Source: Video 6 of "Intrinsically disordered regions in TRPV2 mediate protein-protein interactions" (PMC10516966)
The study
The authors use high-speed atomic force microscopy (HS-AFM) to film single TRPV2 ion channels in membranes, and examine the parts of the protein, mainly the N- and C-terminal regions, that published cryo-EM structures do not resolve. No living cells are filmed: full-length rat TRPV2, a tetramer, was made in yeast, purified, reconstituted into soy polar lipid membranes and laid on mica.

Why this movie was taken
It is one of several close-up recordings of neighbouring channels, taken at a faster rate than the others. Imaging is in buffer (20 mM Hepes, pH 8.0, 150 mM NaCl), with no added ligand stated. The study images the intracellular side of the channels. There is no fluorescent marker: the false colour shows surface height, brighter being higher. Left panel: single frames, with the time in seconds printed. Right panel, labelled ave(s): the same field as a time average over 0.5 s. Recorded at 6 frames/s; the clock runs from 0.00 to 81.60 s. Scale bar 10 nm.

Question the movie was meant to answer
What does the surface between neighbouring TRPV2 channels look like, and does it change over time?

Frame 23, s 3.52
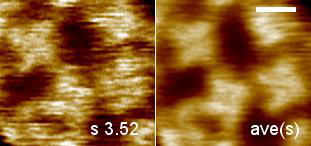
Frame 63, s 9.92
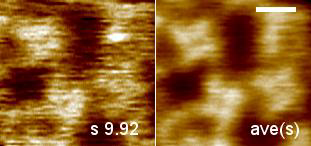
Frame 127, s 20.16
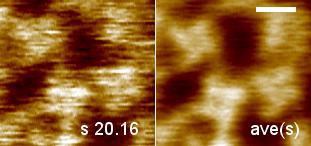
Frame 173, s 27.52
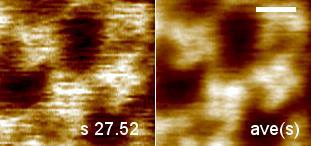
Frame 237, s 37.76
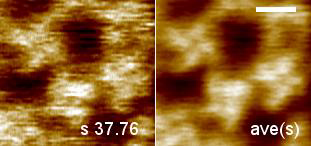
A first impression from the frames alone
A discrete bridge between channels forms, thickens and is lost after about 19 s. Seen: from about 9 s a strip roughly 4 nm wide grows in the averages from the lower left skirt. It stands nearly at skirt height at 21-25 s (frames 132 and 146), weakens near 26.5 s and is gone by about 29 s, leaving a short stub. It runs across the fast-scan direction while nearby gaps stay deep, so a streak or general tip broadening is a poor explanation. Known: in one full-length rat map the first 73 and last 46 residues are unresolved. Inference: termini from one or more subunits may bundle into a slowly reversible link between channels. A single disordered chain should blur out within a frame, so a strip near skirt height lasting seconds would need bundling, folding or binding. A neighbour's moving edge or a trapped molecule is still possible.

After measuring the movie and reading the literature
A 20-second link beside one ion channel
A raised strip about 4.5 nm wide, seen once at one site, joins one TRPV2 channel to material at the picture's edge for about 20 seconds and then disappears while a neighbouring channel shifts; such short-lived channel-to-channel links are already the main result of the source paper.

The tests that would name this strip, namely a wider field or channels without their termini, do not exist in these movies. What follows is one event at one site.

TRPV2 channels sit close together in this membrane, and the gap below the lower left channel is bridged for a while. In single frames the gap rises at 9.1 s from 0.47 to 0.77 of the hole-to-channel brightness range, stays up for 123 frames, and drops to 0.41 at 28.8 s. The weakest point along the strip agrees: 0.48 before, 0.81 during, 0.42 after, against under 0.1 in a control hole. Neighbouring gaps do not follow. The strip is real and starts and stops in steps.

The first description needs two changes. The strip does not grow slowly or widen: the rise takes about half a second, and the width is 4.2-4.8 nm at all ten times measured. Its strengthening at 21-25 s is partly a general brightening of the channel tops. The gap was also half filled before 9 s.

What the strip is made of is untested. Its far end leaves the field. Stray material reaches the area later: a mass taller than the skirts fills the site at 63-66 s. Flexible termini are the simplest reading, because the paper shows such links; the edge of an unseen tetramer is a close rival.

The first reader missed that the strip goes with channel position. It stands while the lower right channel is near one position, and is absent while that channel is displaced by 1.5 nm before and 2.7 nm after (r = 0.87; the lower left channel also follows, the upper left does not). This rests on two transitions. At the loss the channel moves about 2 s earlier, but at the onset it moves with or after the strip, and the strip outlasts a 2 nm shift by more than a second. So motion is associated, not shown to be the cause, and a neighbour withdrawing its own edge would look the same.

The phenomenon is the paper's own. The authors report connections that form and break, assign them to disordered termini, fit a 2.2 s survival time with a tail to 15-20 s, and suggest thick links are intertwined or folded. This event falls in that tail. Its duration depends on the cut-off, one 19.7 s run or fourteen short ones, a caution for dwell times from binarised noisy images.

Movies 2-5 were opened, but the automated search missed the known strip and is no evidence either way. This is a good single example of a published effect.

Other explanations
1. Arm or edge of a mostly unseen tetramer moving in and out of the gap: 35%. For: far end cut off; two visible channels move 1-3 nm with the same timing; material at the lower left rises from 0.65 to 0.81 in the very frame of the loss (frame 181). Against: narrow strip of constant width whose near end stays on the skirt.
2. Trapped or adsorbed molecule, lipid or loose protein: 10%. For: a taller mass fills the site at 63-66 s (1.48) and another lies to its left at 72-74 s. Against: those are broad and exceed skirt height; the strip does not.
3. Imaging artefact (streak, tip change, gain, drift correction): 5%. Against: crosses the fast axis, controls flat, upper left channel does not follow. Display gain does explain part of the brightening at 21-25 s.

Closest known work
PMC10516966 (source, opened) is nearest: same protein, same phenomenon, same explanation. Left over: this single event, and the link state going with channel position, which it does not analyse.
PMC9510099 (passages opened): about 75 disordered residues at the TRPV2 N-terminus; no membrane, no links.
PMC9776203 (passages opened): review of HS-AFM of disordered proteins; no channel-channel links in the passages read.
PMC12412613 (passages opened): lipid-modulated FocA-GlpF contacts by HS-AFM; terminal bridges not mentioned in the passages read.
PMC9712761 (abstract only): membrane-mediated association; different mechanism.

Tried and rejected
- Averaging artefact: rejected, steps are in single frames.
- Widening: rejected, FWHM flat at 10 of 10 times.
- Global brightness: rejected as cause of the step, accepted as part of the rise at 21-25 s.
- First lower right shift estimate hit its 10 px limit; repeated with wider ranges.
- 'Motion comes first': rejected as a rule; true at the loss, not at the onset. The overall best lag of about 2 s (r = 0.94) is driven by the loss.
- The 64 s rise as a second bridge: rejected, a tall mass enters from the edge.
- Automated search of Movies 2-5: failed its positive control, discarded.

